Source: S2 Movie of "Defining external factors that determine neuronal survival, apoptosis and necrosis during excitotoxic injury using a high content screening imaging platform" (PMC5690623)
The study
The authors built an automated imaging and analysis assay for cultured mouse cerebellar granule neurons in 96-well plates, and used it to test how outside conditions (seeding density, calcium, glucose) and signalling inhibitors affect the response to excess glutamate.

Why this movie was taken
It is one of two movies comparing seeding densities; this one is the 50,000 cells/well culture (the other is 100,000). Neurons were grown for 7 days in vitro, then stimulated with glutamate; the dose and exposure time for this movie are not stated. Propidium iodide (PI) in the medium enters cells whose plasma membrane has ruptured and stains their nuclei. One field of view, widefield fluorescence, 10x objective. The display is false-coloured; the paper does not explain the colours, but the small pink-red spots are presumably PI-stained nuclei on a purple to blue background. The printed clock runs from 0 to 2070 min over 47 frames, about 45 min apart if evenly spaced (the general methods give 1 h intervals). No scale bar.

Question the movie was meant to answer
Does PI staining change across the field after glutamate, and if so when, where and in what spatial pattern?

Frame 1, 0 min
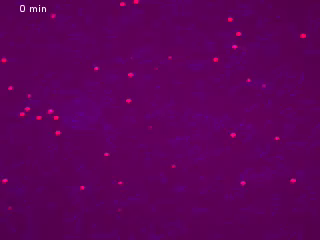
Cultured mouse cerebellar granule neurons, 7 days in vitro, are being challenged with glutamate, the transmitter that excites them and that they also release themselves [PMC5744399]. In such neurons, glutamate opens AMPA and NMDA receptors. Depolarisation relieves the magnesium block of NMDA receptors, calcium enters, and pumps and mitochondria clear it. Excess glutamate can overwhelm that clearance: mitochondria fail, ATP falls, ion gradients collapse and the membrane ruptures (necrosis). Milder injury can instead trigger apoptosis, in which the membrane stays sealed until late. PI reports only the rupture, by entering and binding nucleic acid, so it cannot by itself separate primary necrosis from late apoptosis.

At the start, most of the culture presumably still excludes PI; these living neurons are unlabelled and essentially invisible here, so the dead fraction cannot be calculated. Roughly 35 compact, PI-stained nuclei are scattered through the field, several of them faint, perhaps from partial dye loading or degraded DNA. Their presence at 0 min probably reflects background death from culture or handling, although very early glutamate injury cannot be excluded because the exposure time is unstated. A loose group of seven may simply follow uneven seeding. The test is whether new nuclei join this baseline, and whether they appear at random, in clusters or as a spreading front.

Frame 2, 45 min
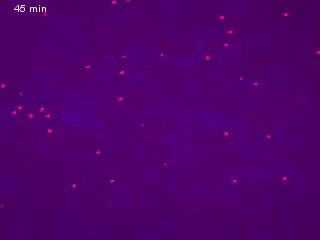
The culture shows no wave of membrane rupture in the first 45 minutes. Once a shared displacement of the whole field is allowed for, nearly all PI-stained nuclei keep their arrangement, including the loose group of seven. Two nuclei leave at one edge and another enters opposite, so these are not deaths or recoveries.

Two places differ. A barely detectable nucleus near the upper middle is now clearly stained, perhaps a neuron whose membrane is becoming leakier, although one frame cannot exclude fluctuation. Near the upper right, one stained nucleus is missing and another lies a short distance away: either a detached corpse moved, or one was lost and a different neuron ruptured.

The quiet does not show that neurons are unharmed. In other excitotoxicity work, calcium overload and mitochondrial failure can precede rupture by hours, and PI cannot see those steps. The stable nuclei support the background-death reading of the baseline, without proving it.

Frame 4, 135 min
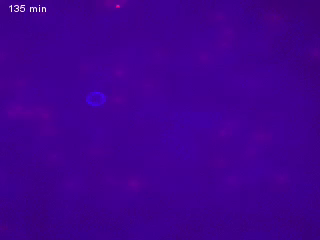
The neurons have begun to lose membrane integrity, but only a few at a time. By 90 min about seven new PI-stained nuclei had joined the baseline at six sites, scattered across the culture rather than along a front. Two lie side by side and a few others close to older dead nuclei, too few to show that one death provokes the next. Faint signals at most of these sites at 135 min suggest lasting rupture. Three further blurs, one left of the upper centre and two right of centre, lie where nothing was stained at 90 min, so neurons there have probably ruptured in the last 45 minutes.

The near-disappearance of crisp nuclei at 135 min is loss of focus, not recovery: the blurs keep the earlier arrangement. The single sharp nucleus is probably a detached, floating one, and the ring an out-of-focus particle. The stained body near the upper right has moved a little further by 90 min while its neighbours held their places, which favours a detached corpse over one loss and one new rupture there.

Scattered early rupture would fit neurons differing in receptor load or energy reserve, so that the weakest fail first, although without an unstimulated control, continuing background death remains possible.

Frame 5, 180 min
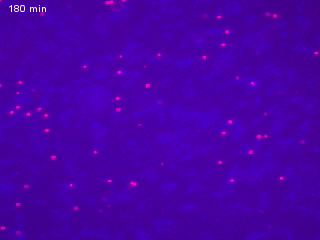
The neurons that had ruptured remain ruptured, and the dead population has grown substantially. With focus restored, compact PI-stained nuclei reappear over the faint blurs of 135 min, including the loose group of seven, which supports loss of focus rather than recovery. PI therefore keeps a cumulative record here: a torn membrane apparently does not reseal, and most corpses stay attached to the substrate.

Roughly 45 clear nuclei and about 15 fainter ones are now visible, against about 37 in all at 90 min, so some 20 neurons have become permeable in 90 minutes. Three of them lie over the new blurs of 135 min and had ruptured by then. Several at the lower left are clear now but left no blur at 135 min, so they probably ruptured in the last 45 minutes, though deep defocus could hide weak staining. Some faint nuclei may be neurons just becoming permeable, others shrunken or degrading remnants.

The sharp nucleus of 135 min has given way to a hazy ring at about the same place, fitting a body above the neuron layer. The new deaths are scattered, with wide unstained stretches and no front. Most neurons are probably still sealed, either coping with their calcium load or injured in ways PI cannot yet show.

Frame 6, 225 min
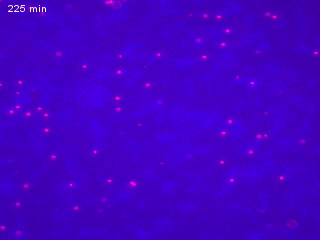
A few more neurons are becoming permeable, and some appear to be doing so gradually. Near the upper right, three or four nuclei that were barely stained or faint at 180 min are now clearer, as is one toward the lower left. Neighbouring nuclei stay about as bright and sharp, so neither refocusing nor the slightly brighter background readily explains this. These neurons are probably still loading dye through a membrane that leaks before it fails fully. That favours recent injury over old remnants for these faint nuclei, whereas other small, dim ones have not brightened and may be degraded corpses.

One soft nucleus at the upper left and a small one at the top have no clear counterpart at 180 min, so they are probably new ruptures. Several brightening nuclei share the upper right, but deaths elsewhere argue against a front. The new hazy ring at the lower right is probably floating debris. Most earlier corpses remain attached. Only about five sites have become newly detectable in these 45 minutes, so deaths are arriving more slowly than the average pace between 90 and 180 min.

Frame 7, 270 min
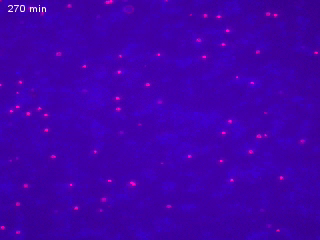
More neurons are losing membrane integrity, and several that were leaking at 225 min have now loaded fully. Faint nuclei at the top left, upper right, right of centre and lower left have become bright and compact, while established corpses stay about as bright and the background is no brighter. This supports the idea that faint nuclei can be recent injuries caught partway through dye entry. Two near the centre are still only slightly brighter, so neurons differ in how fast they leak, whereas several tiny, dim spots remain unchanged, as expected of old remnants.

At least one nucleus, low and just right of the midline, went from undetectable to bright within 45 min, suggesting more abrupt rupture. Another sharp spot at the lower right is less certain, because it appeared near where the hazy ring vanished.

About ten sites have become newly detectable, twice as many as in the preceding interval but similar to the average pace between 90 and 180 min, so the rate is fluctuating rather than steadily climbing. The sites remain scattered. Independent failure, as each neuron exhausts its calcium clearance or ATP, fits better than a spreading front.

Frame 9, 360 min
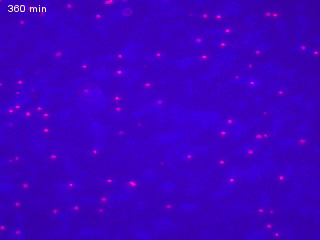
More neurons are rupturing, and faint PI entry often comes shortly before full loading. About six nuclei, near the top left, right edge, lower left and lower right, became clearly stained by 315 min, and two more, at the top left and toward the right edge, by 360 min. Most were already barely visible at 270 min. The last of these stayed faint through 225, 270 and 315 min, then brightened about fourfold, as if a small leak lasting at least 90 min gave way to full membrane failure. Neighbouring corpses barely changed, so focus does not explain this.

Faintness does not always predict rapid failure: one soft nucleus near the centre has not brightened, so it may be a degraded or out-of-plane corpse rather than a slowly leaking neuron. The doubtful lower-right spot has shifted, so it is probably a loose body.

Two new deaths lie close together at the lower right, which could reflect shared local stress, but the others are widely separated. Death continues without a front, still best explained by neurons reaching their limits individually; in cortical neurons too, the moment of glutamate-induced calcium failure varies stochastically from cell to cell [PMC9313431].

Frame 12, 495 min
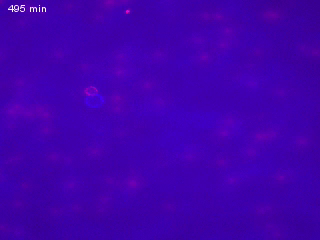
The neurons are still dying in ones and twos, and the apparent near-emptying of the field at 495 min is loss of focus, because dim blurs keep the arrangement of the corpses. By 450 min one neuron right of centre had clearly ruptured beside two older stained nuclei, and the blur there remains elongated at 495 min. A faint nucleus appeared at the lower left and also persists as a blur. A small spot below centre is probably another death, though a loose fragment is possible.

Two faint nuclei, near the left edge and upper left, took up more PI by 450 min, consistent with small leaks becoming full membrane failure.

With only about five newly detectable sites in the 90 min to 450 min, death has slowed from the pace between 225 and 315 min. The death beside older corpses could reflect shared local stress, but one case is weak evidence, and no front has formed. The sharp top spot was a hazy ring at 360 min, so it is probably a body floating above the neurons, not a new death.

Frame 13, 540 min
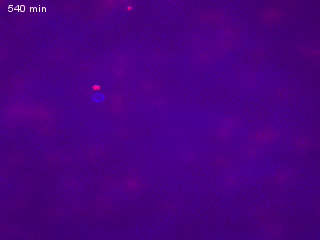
No new neuronal death can be identified between 495 and 540 min, and none can be ruled out. The attached corpses have softened further, but broad PI haze still marks the group of seven, the lower-centre nucleus and the elongated patch right of centre. These established corpses therefore seem to remain in place. Weaker ones are lost in the background through defocus, which says nothing about membrane repair or dye loss.

The bright compact body left of centre is probably not a fresh rupture. A PI-channel ring lay nearby at 495 min and has apparently closed into a spot as the neurons blurred, as expected if focus moved toward a body above them. Its partner ring in the other channel shrank too, so both may come from one particle or a small clump. These signals and the sharp top spot shifted slightly while the corpse blurs stayed put, which supports floating debris or detached dead cells, though a focus-related image shift could contribute.

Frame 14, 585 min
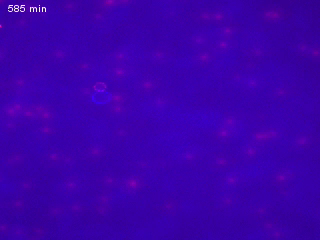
The ruptured neurons are still permeable and still in place, and a few more have joined them. As focus partly returns, soft PI-stained nuclei reappear over the 540 min blurs, including the group of seven, the lower-centre nucleus and the elongated patch right of centre, which now looks like two or three corpses lying close together. This again fits loss of focus rather than resealing or dye loss.

Two soft nuclei have no counterpart in the similarly blurred view at 495 min: one at the lower right below an older corpse, the other at the lower left near the bottom of the field. Neurons there probably ruptured between 495 and 585 min; the deeper blur at 540 min prevents closer timing. Fainter haze beside an older corpse at the lower right and below centre may mark one or two more.

Roughly 65 nuclei, many faint, can be made out, fewer than the 80 or so visible in focus by 450 min, so weak nuclei are still hidden and this count cannot be read as the toll. The nuclei remain scattered, with a wide unstained area near the centre and no front, so neurons still seem to fail individually.

The bright body left of centre has reopened into a PI-channel ring as the neurons sharpened, and its partner ring has widened. That strengthens the case for material above the cell layer. The top spot's disappearance also suits a floating body.

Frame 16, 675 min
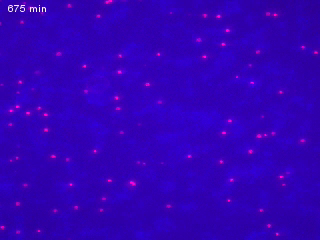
The neurons have kept dying slowly, and the cumulative toll is now readable. With focus recovered by 630 min, corpses reappear at their earlier sites, so nothing had resealed or washed away. Roughly 75 clear PI-stained nuclei and a dozen faint ones are visible, against about 60 in all at 180 min and nearly 85 at 450 min. The two soft newcomers of 585 min, at the lower right and near the bottom at the lower left, are bright and compact, confirming ruptures hidden by the blur. A faint nucleus at the lower left has loaded more dye since 450 min, and fainter new ones lie below centre and beside an older corpse at the lower right.

Between 630 and 675 min, I see no convincing new rupture or dye loading, so membrane failure has paused or is too infrequent to register in 45 min. The patch right of centre resolves into three neighbouring corpses. The small middle one was already stained at 0 min, so it is the oldest; the flanking neurons ruptured by 90 and 450 min.

A small sharp spot at the lower right, first seen at 630 min, has shifted relative to its neighbours and is probably a loose body. It is separate from the doubtful spot nearer the bottom edge, which holds its place. Deaths still form no front, and the centre remains sparse, though uneven seeding could contribute.

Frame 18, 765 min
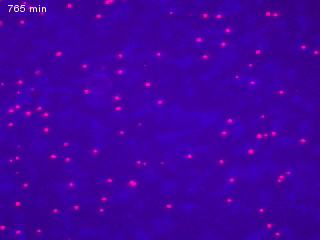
Only one neuron convincingly loses membrane integrity in these 90 minutes, so death is now very slow, though this cannot exclude a later collapse. Toward the lower left, just above two older corpses, a nucleus absent at 675 min was faintly PI-stained by 720 min and clear by 765 min. That course suggests a membrane that leaked before it failed fully. Its dead neighbours could point to shared local stress, but this single case cannot separate that from chance.

Many other nuclei, old corpses included, also look stronger and crisper. Because this happens across the field as the background changes, focus or display scaling explains it better than simultaneous dye loading; several tiny specks that have become clearer cannot be counted as deaths. The small loose body at the lower right has drifted on and now touches a neighbouring nucleus. Corpses otherwise stay put and no front has formed. The most vulnerable neurons may already have died, though PI cannot show whether the survivors are healthy.

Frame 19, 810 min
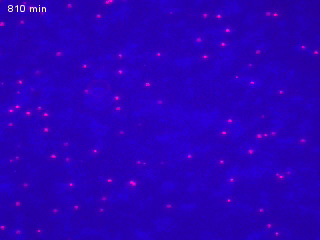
No clear new death appears in this interval; the neurons that had ruptured remain permeable and attached, and the slow phase continues. Many nuclei look weaker at 810 min, including long-established corpses, but they keep their positions, and the background has shifted across the whole field. This reverses the strengthening seen at 765 min, so both changes are better explained by signal or display scaling than by dye entry followed by dye loss. Slow loss of DNA from corpses could add to the fading, but would not readily weaken so many at once.

One signal at the upper left edge runs against the trend: it is brighter and sits slightly farther into the field. A neuron may have ruptured there, or a loose corpse may have drifted into view. The small loose body at the lower right has moved to the other side of the nucleus it touched, as only something unattached would. With so few candidates, most neurons still sealed at 765 min have probably stayed sealed, though weak new staining could be missed in this dimmer frame.

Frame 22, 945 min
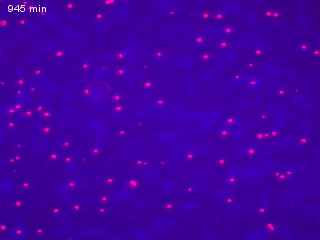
The neurons continue to die slowly: one convincing new membrane rupture appears, below and right of centre. PI was undetectable there at 855 min, faint by 900 min and still present, clearer, at 945 min, as expected of a neuron leaking dye before, or without yet reaching, full membrane failure. It has no dead neighbour close by, so it again fits individual failure rather than spread from an earlier corpse. A soft nucleus toward the upper left, faint for hours, has gained PI relative to other faint nuclei since 810 min, which suggests a very slow leak. Another very faint patch left of the upper centre, near older corpses, has been barely detectable since 630 min and may be a further slow leaker.

Most other corpses strengthen together as the background shifts, reversing the fading at 810 min. This supports signal or display scaling over dye loss, and means the tiny specks that re-emerge are not new deaths. The doubtful spot near the bottom edge at the lower right, uncertain since 270 min, closed up against a neighbouring nucleus by 900 min, as a loose body would. The upper-left edge signal is larger and slightly farther into the field, which favours a drifting corpse or clump over a fresh rupture.

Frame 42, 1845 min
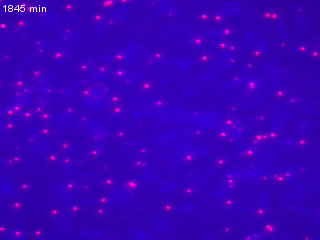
Slow attrition has given way to faster, mostly faint, new staining. About 97 stained sites at 945 min become roughly 117 by 1620 min, near one per 45 min, then about 143 by 1800 min, near six per 45 min, before levelling by 1845 min. Delayed membrane failure after hours of calcium and energy stress is a plausible cause, but continuing culture decline is not excluded.

Both suspected leaks at 945 min, left of the upper centre and below and right of centre, have loaded more dye, the second climbing steadily to full brightness, which supports gradual membrane failure. Many other newcomers instead reach a low plateau and hold it for hours, so they are not simply neurons caught midway through filling. They may be late apoptotic cells with little intact DNA, fragments, or other cell types. The clear nuclei stay at about 80.

Several newcomers lie beside older corpses, especially right of centre, at the lower right and within the left-hand group of seven, but no more often than chance placement would give. New sites appear throughout the field and reveal no front.

Most bright corpses persist, but several weak nuclei at the upper right have faded and some tiny specks are lost. DNA breakdown or detachment is plausible, so PI's cumulative record is incomplete.

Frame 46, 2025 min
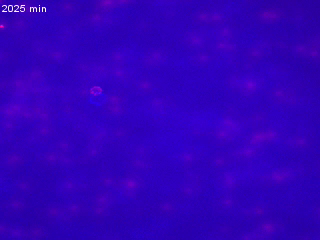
The neurons show only a few faint new sites by 1890 min, for example beside weak nuclei at the upper right and near the group of seven on the left. The bright corpses and most of the faint sites, including the cluster right of centre, hold their places. Those late newcomers are therefore stained nuclei or fragments rather than one-frame fluctuation. None clearly loads more dye in these 45 minutes, so they may be leaking slowly or be degraded remnants.

From 1935 min the cell layer is out of focus, but broad PI haze still marks the established corpses at 2025 min. They appear to remain permeable and attached. At a few places, notably among the group of seven and near the bottom at the lower left, haze that was absent at 1935 min is present at 2025 min although the known corpses are about equally blurred, so neurons or fragments there have probably become stained. Weaker nuclei cannot be followed.

The upper-left edge body stays sharp as the neurons blur, so it probably lies above them. This strengthens the case for a detached corpse or clump over a fresh rupture. The ring left of centre has contracted again, as expected of suspended material.

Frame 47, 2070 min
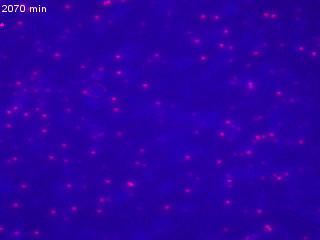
The ruptured neurons are still permeable and mostly attached at the end, and more faint deaths have probably joined them. With focus restored, compact PI-stained nuclei reappear over the 2025 min blurs, including the group of seven and the crowded patch right of centre. Roughly 165 stained sites are visible, about 80 of them clear, against 35 at the start and nearly 150 at 1890 min. The rise comes even though established corpses look about a third dimmer, so brighter display does not explain it.

About 20 faint sites were undetectable at 1890 min, among the group of seven, at the upper right, right of centre and toward the bottom. Few can be dated to these last 45 minutes, because the blurred frames hid weak nuclei, but staining had not stopped. The faint sites may be leaking neurons or degraded nuclei and fragments. Deaths built up across the field without a front, fitting neurons failing individually, though local stress, uneven seeding and background death remain possible without a control.

The ring left of centre widened as neurons sharpened, supporting suspended material. The upper-left edge body, however, stays compact in both focal states, so my placement of it above the neurons is less secure.

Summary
Excess glutamate can overload cerebellar granule neurons with calcium through NMDA receptors. Mitochondria fail, ATP falls and the membrane may rupture, or apoptosis may follow with later rupture. PI reports only the rupture, so sealed neurons, injured or healthy, stay invisible.

About 35 nuclei were already stained at 0 min, probably mostly background death. Seven new ones had joined by 90 min and some 20 more by 180 min, giving about 60. Neurons kept rupturing at about five to ten per 45 min until 315 min, several loading PI gradually, to reach about 80. Death then slowed: about 88 sites at 675 min, 97 at 945 min and 117 at 1620 min. A second rise followed, mostly of faint sites, to about 143 by 1800 min and roughly 165 by 2070 min. Clear nuclei stayed at about 80 from 765 min.

Most corpses stayed permeable and attached. Their softening or near-disappearance around 135, 405, 495–585, 1260, 1440 and 1935–2025 min was loss of focus. The neurons mostly seem to have failed individually, at different times.

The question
Yes, PI staining increases, in two phases: mainly 45–315 min, then, after a slow stretch, from about 1620 min to the end (compare 0, 180, 360, 945, 1620 and 2070 min). Deaths are scattered without a spreading front: the time at which a site first stains shows no relation to its position. Late sites lie beside older corpses no more often than chance would give. In the companion movie at 100,000 cells/well, stained nuclei instead rise from about 40 to over 1,300, mostly between 240 and 720 min, and the half-way time sweeps across the field from about 420 to 600 min.

Blurred frames limit the timing. Without an unstimulated control, the rise cannot be assigned to glutamate. Living neurons are unlabelled, so the dead fraction is unknown, and one movie per density suggests, but cannot establish, a density effect.

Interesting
1. Some nuclei took up PI slowly, one staying faint for at least 90 min before filling (225–360 min), while at least one went from undetectable to bright within 45 min (225–270 min). Neurons may leak before rupturing, or die by different routes. I am fairly confident of the gradual loading, not its cause. Minute-scale imaging with calcium, caspase and ATP reporters would test it.

2. Late sites are mostly faint, and many hold a low plateau for hours rather than filling, unlike the bright, compact early corpses. They could be late apoptotic cells with degraded DNA, fragments, or glia. Confidence is fairly high that they differ, low on why. Caspase inhibition, cell-type markers and a total nuclear stain would help.

3. Death stays scattered here but sweeps through the denser culture. In hippocampal networks, excitotoxic injury can spread between connected neurons through GluN2B receptors [PMC5030638], so sparser connections or less released glutamate could stop a wave from forming; this is a guess. Matched densities with and without an NMDA blocker added after the initial stimulus, and death positions mapped against all nuclei, would test it.

